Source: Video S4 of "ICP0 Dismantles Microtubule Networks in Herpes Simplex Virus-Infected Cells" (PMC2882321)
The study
The authors build HSV-1 viruses that express GFP-tagged forms of ICP0, a viral RING-finger E3 ubiquitin ligase, and follow where the protein is in infected Vero cells (monkey kidney line) over time.

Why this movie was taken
It tests the effect of a drug on the distribution of a mutant ICP0. Cells were infected with HSV-1 0ΔRING (5 pfu per cell), which encodes GFP-tagged ICP0 lacking the RING-finger domain. Cycloheximide blocked protein synthesis from 0.5 h before to 10 h after infection and was then removed. At 4.0 h after removal, a field was chosen and nocodazole, an inhibitor of microtubule polymerization, was added to 10 µg/ml. Green is the GFP-tagged ICP0ΔRING; no other structure is labelled. Single panel, live fluorescence microscopy at 37°C. Filming began 1 min after drug addition, one frame every 30 s for 30 min (61 frames). No clock or scale bar is visible in the first and last frames.

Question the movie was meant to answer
Does the distribution of ICP0ΔRING change during nocodazole treatment and, if so, how, when and in which cells?

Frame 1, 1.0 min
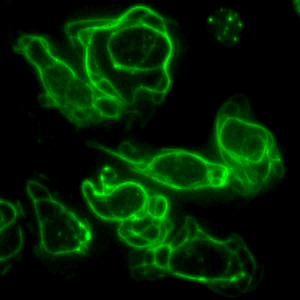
These Vero cells are 4 h out of a cycloheximide block. During the block, immediate-early viral transcripts would have built up, and release lets them be translated in a burst. One product is ICP0, which in other work first enters the nucleus, uses its RING finger to drive degradation of PML at nuclear bodies (ND10), and later moves to the cytoplasm. RING-finger mutants have been reported to stay mainly nuclear [PMC2861674], so the largely cytoplasmic mutant seen here is notable. Without RING-dependent ligase activity it may linger on structures that the active enzyme would destroy.

Most cells hold ICP0ΔRING in smooth, continuous strands that curve around nuclei, close into loops and run along a tapering process. The nuclear interiors are dim, with a few fine puncta. One cell differs: its ICP0ΔRING sits in discrete dots within a rounded, probably nuclear area, consistent with ND10 and perhaps an earlier stage of infection.

The long, curved strands resemble bundled microtubules, though without a tubulin marker other filaments or membrane edges remain possible. Nocodazole tests this: it binds tubulin dimers and blocks assembly, so dynamic microtubules shrink while stabilized ones resist. One minute into the drug nearly all strands are intact, so this is close to a baseline. It is not free of clumps: the triangular cell already carries a large bright body at its tip, and the hooked loop of the coiled central cell is already patchy. The nuclear-dot cell offers an internal comparison.

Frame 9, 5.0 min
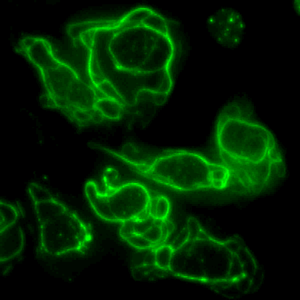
ICP0ΔRING strands are starting to break down, but at different rates in different cells. In the triangular cell, the thin outline on the side facing the left-edge cell turns beaded from about 3 to 4 min, and by 5 min it is a row of dots and short segments, while the thicker strands on its other sides are still continuous. In the cell at the lower right, a few dots begin to appear among its finest strands. In the hazy cell beside the spindle-shaped cell, the fine strands below the nucleus lose contrast without forming dots. Thick bundles in most other cells remain continuous.

This onset within minutes fits microtubule loss: nocodazole ties up free tubulin, so dynamic polymers shrink and the protein bound to them either disperses or collects on remnants. Diffuse signal rises modestly in most strand-bearing cells, including ones with intact strands, and it also rises in the companion movie of this mutant without drug, so continued synthesis explains it at least as well as release from strands. Thick bundles probably resist because they are more stable, perhaps because ICP0ΔRING itself crosslinks or coats them, though uneven drug response is also possible. The nuclear dots in the comparison cell keep their positions, so those deposits show no dependence on microtubules over this period.

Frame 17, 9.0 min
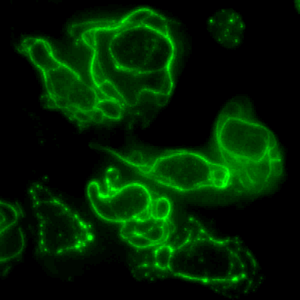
The breakdown has spread through a second cell, and ICP0ΔRING is collecting into dots along the paths its strands occupied. In the large cell at the lower right, the thin peripheral strands turn beaded from about 5.5 to 6 min and are mostly rows of separate puncta by 9 min, while the thick bundle along its lower edge stays largely continuous. The triangular cell, which started earlier, is now mostly dots, with a short streak along its lower edge and a faint strand across its top. Some thin outer strands of the large upper cell are also becoming punctate.

Because the dots keep the old layout, the strands seem to break at many points along their length rather than only shorten from their ends. ICP0ΔRING probably clings to short microtubule remnants or to itself as the polymer beneath is lost. Thin strands failing before a thick one within one cell favours bundle stability over uneven drug entry, at least there.

The hazy cell keeps its perinuclear loop, while the strands below its nucleus stay faint, with little sign of beads. The nuclear dots stay in place.

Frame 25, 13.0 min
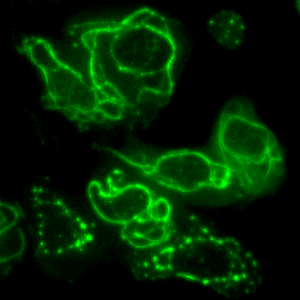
The two responding cells now go from strand breakage to coarsening, while thick bundles begin to give way. In the lower-right cell, the heavy lower bundle that was continuous at 9 min breaks into puncta, leaving one short rod, and the small loop beside the nucleus thins, opens and fragments by 12.5 to 13 min. Bundling therefore delayed loss in this cell but did not prevent it.

ICP0ΔRING in this cell and the triangular one now sits in rounder, more widely spaced dots with little obvious gain in cytoplasmic haze. Much of it probably stays aggregated as its scaffold is lost, with neighbouring remnants merging or drawing together, though individual fusions cannot be followed here.

Elsewhere the response is local: the hooked loop of the coiled central cell becomes patchy while its main coils hold, and the perinuclear strand of the large upper cell thins in places. The nuclear dots persist.

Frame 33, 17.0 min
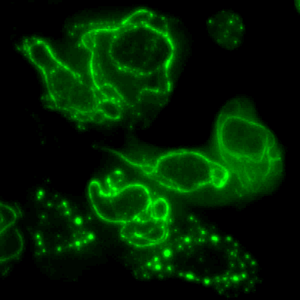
ICP0ΔRING in the two responding cells is now consolidating into fewer, larger, rounder bodies, as expected for cohesive material freed from its scaffold. In the lower-right cell, the bracket-shaped remnant beside the nucleus collapses between 13 and about 15 min into one large dot with smaller neighbours, and the surviving rod shortens to a compact body by 17 min. In the triangular cell, a cluster of adjoining dots on the edge facing the coiled cell draws into a single round dot by 16.5 min, giving more direct evidence of merging than I had at 13 min. Self-association of ICP0ΔRING, perhaps liquid-like, could drive this, but retraction of attached membrane or filaments could also pull remnants together.

The large upper cell is following more slowly: its perinuclear strand becomes beaded and its upper outer loop breaks, while thicker segments hold. The main coils of the central cell, the spindle-shaped cell and the hazy cell still resist. The nuclear dots persist.

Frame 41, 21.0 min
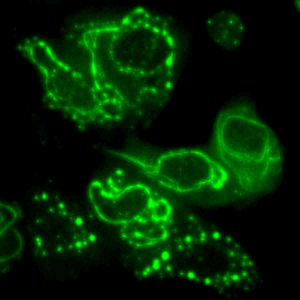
The thick ICP0ΔRING bundles in the large upper cell are now failing: the heavy strand along the outer side of its nucleus was nearly continuous at 17 min, develops gaps from about 19 min, and by 21 min is a row of swollen beads. Brighter swellings beside emptying gaps suggest that protein draws along the strand into clumps instead of simply dissolving. This fits cohesive material losing its microtubule core, though polymer breakage followed by local retraction could look similar. The neighbouring arm of strands also fragments at its inner end.

In the lower-right cell, two neighbouring dots come together by about 19 to 20 min into an elongated body, still nearly twice as long as wide at 21 min. They may be touching without having merged.

The central cell's lower coil turns patchy, and ICP0ΔRING thickens where its main coil meets the small ring. The spindle cell is no longer simply resistant: the cluster of loops at its end next to the hazy cell narrows, and its outer wall swells into a thick crescent. Its process loses some tip signal and the small loop at its base flattens, but most of its strands remain continuous. The hazy cell's perinuclear strands and the nuclear dots persist.

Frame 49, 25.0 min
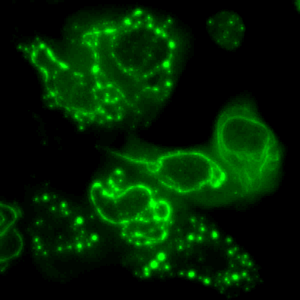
ICP0ΔRING in the large upper cell now passes from strand breakage to rounding, repeating the sequence of the earlier responders about 10 min later. Its long central strand, still continuous at 21 min, thins on either side of a growing swelling and by 25 min is a beaded line with one large round dot. The clumps beside the nucleus also become rounder and better separated, and the small ring between the arms breaks into dots.

In the lower-right cell, the elongated body stays about twice as long as wide, often with two lobes, through 23.5 to 24 min, and then becomes round by 24.5 min. A pair that stayed in contact for several minutes and then merged within about a minute fits this better than steady, slow relaxation, although a turn of the pair in depth could also shorten it. Fluid-like merging is therefore possible but its viscosity cannot be read from this event. Its closest large neighbour comes into contact but does not fuse with it.

In the spindle cell, the strand under the nucleus separates from the process and the basal loop reopens into a small ring, so bundles can rearrange without beading, as strands also do in the companion movie without drug. The crescent at its other end draws into two swellings. The central cell's main coil frays into fine puncta along its lower edge. The hazy cell stays filamentous, and the nuclear dots persist.

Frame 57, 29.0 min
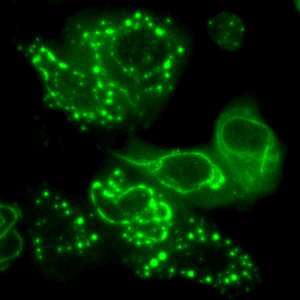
ICP0ΔRING in the large upper cell is completing its change from strands to bodies. The strand across its top, still a continuous segment at 25 min, splits into separate dots, the central beaded line loses most of its links, and the outer loop breaks into short rods. Two neighbouring perinuclear dots appear to become one by 28.5 min, so loss of scaffold and coalescence continue together.

The central cell is now following: its lower coil resolves into beads and its small ring opens into a thick hook, while the main coil largely holds. In the spindle cell, the crescent at the end next to the hazy cell splits into two rounded bodies, so even this slow cell is converting locally while its perinuclear and process strands persist. In the hazy cell, the strands below the nucleus are faint and one straight rod stands out. It still forms no large bodies, so thin strands there may be lost without clumping, although focus could contribute.

The largest neighbouring pair in the lower-right cell still has not fused, so the liquid-like interpretation remains tentative. The nuclear dots hold their positions near the end of filming, showing that cytoplasmic ICP0ΔRING varies widely in nocodazole sensitivity while the nuclear deposits are not reorganized.

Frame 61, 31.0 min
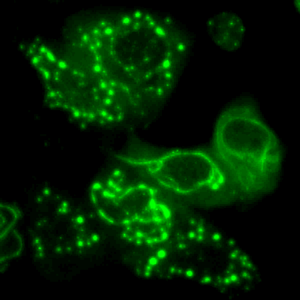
ICP0ΔRING in the central cell is now entering the breakage-and-coarsening sequence even in its thickest strands. Its hook contracts into a swollen crescent against the neighbouring clump, and the outer arc of the main coil thins between brighter segments. Local thickening beside thinning again suggests that protein draws along a failing scaffold, although retraction of the scaffold itself could contribute. In the large upper cell, the elongated perinuclear clump and a short rod round up.

The big pair in the lower-right cell remains separate, so these bodies may be viscous, hardening or held apart. The hazy cell's straight rod fades and blurs, but focus could explain this. In the spindle cell, one of the bodies at the end next to the hazy cell becomes round, while its other strands stay continuous, as do those of the cell at the left edge. The nuclear dots persist, somewhat fainter than at the start.

Over 30 min, nocodazole treatment thus accompanies conversion of cytoplasmic strands to bodies at cell-specific times. In the companion movie of the same mutant at the same stage without drug, strands bend and shift but stay continuous for 30 min, so the conversion is not simply what this mutant does with time. This strongly supports microtubule dependence, although no tubulin marker shows the polymer itself being lost.

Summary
ICP0ΔRING enters nocodazole mainly as continuous cytoplasmic strands looping around nuclei. These strands probably coat or bundle microtubules, although tubulin is unlabelled. In responding cells they break at many points, leaving beads along their old paths, and the beads then coarsen into fewer, rounder bodies. The triangular cell beads from about 3 to 4 min. The lower-right cell follows at 5.5 to 6 min, and its thick bundle breaks by 13 min. Bodies coarsen and merge in both by 17 min. The large upper cell loses thin outer strands from about 9 min, its thick strands from about 19 min, and is mostly bodies by 29 to 31 min. The central cell is only partly converted at 31 min. The spindle cell keeps most strands but condenses its end loops into a crescent by 21 min and rounded bodies by 29 to 31 min. The left-edge cell keeps continuous strands. The hazy cell loses filament contrast without forming large bodies. Nuclear dots hold their arrangement, though they dim by about a fifth while the nuclear signal around them rises. The likely mechanism is loss of a microtubule scaffold beneath self-associating protein.

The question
Yes, the distribution changes: cytoplasmic ICP0ΔRING goes from continuous strands (1.0 min) to beads (9.0 min) and then separate round bodies (17.0 to 31.0 min). The triangular and lower-right cells change first, the large upper cell later (25.0 and 31.0 min), and the central cell incompletely (31.0 min). The spindle cell changes only at its end loops, the left-edge cell retains strands, the hazy cell's strands fade, and the nuclear-dot cell keeps its pattern. The movie clearly answers how, when and in which cells. On the cause, the companion movie of the same mutant without drug keeps continuous strands for 30 min, so a drug effect is well supported. Microtubule loss is the likely route, but no tubulin marker shows it here.

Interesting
1. Neighbouring cells differ in onset by more than 15 min, and thin strands often fail before thick ones. ICP0ΔRING might stabilize the microtubules it bundles. In another companion movie, RING-intact ICP0 loses its strands without any drug, so the RING domain may decide whether they last. I am confident of the variation and unsure of the cause. Labelled tubulin, acetylated-tubulin staining and a range of ICP0ΔRING levels would test this.

2. Bodies merge, but contact does not ensure it. One pair stayed in contact for about 4 min and then became round within about a minute, while a large touching or nearby pair stayed separate through 31 min. The material could be a condensate with a barrier to fusion, or clumps held on remnants. Confidence is moderate for merging and low for a liquid state. FRAP, faster volumetric imaging and nocodazole washout would help, the last showing whether strands re-form.

3. The hazy cell loses about a third of its fine filament signal but forms no large bodies, so release and clumping may be balanced differently in each cell. Its rising diffuse signal does not show release, because diffuse signal also rises in the companion movie without drug, where strands persist. New synthesis is the simplest explanation there. Confidence is moderate for the strand loss and low for a soluble pool. Photoactivated ICP0ΔRING and z-stacks, with renewed cycloheximide, would separate these.

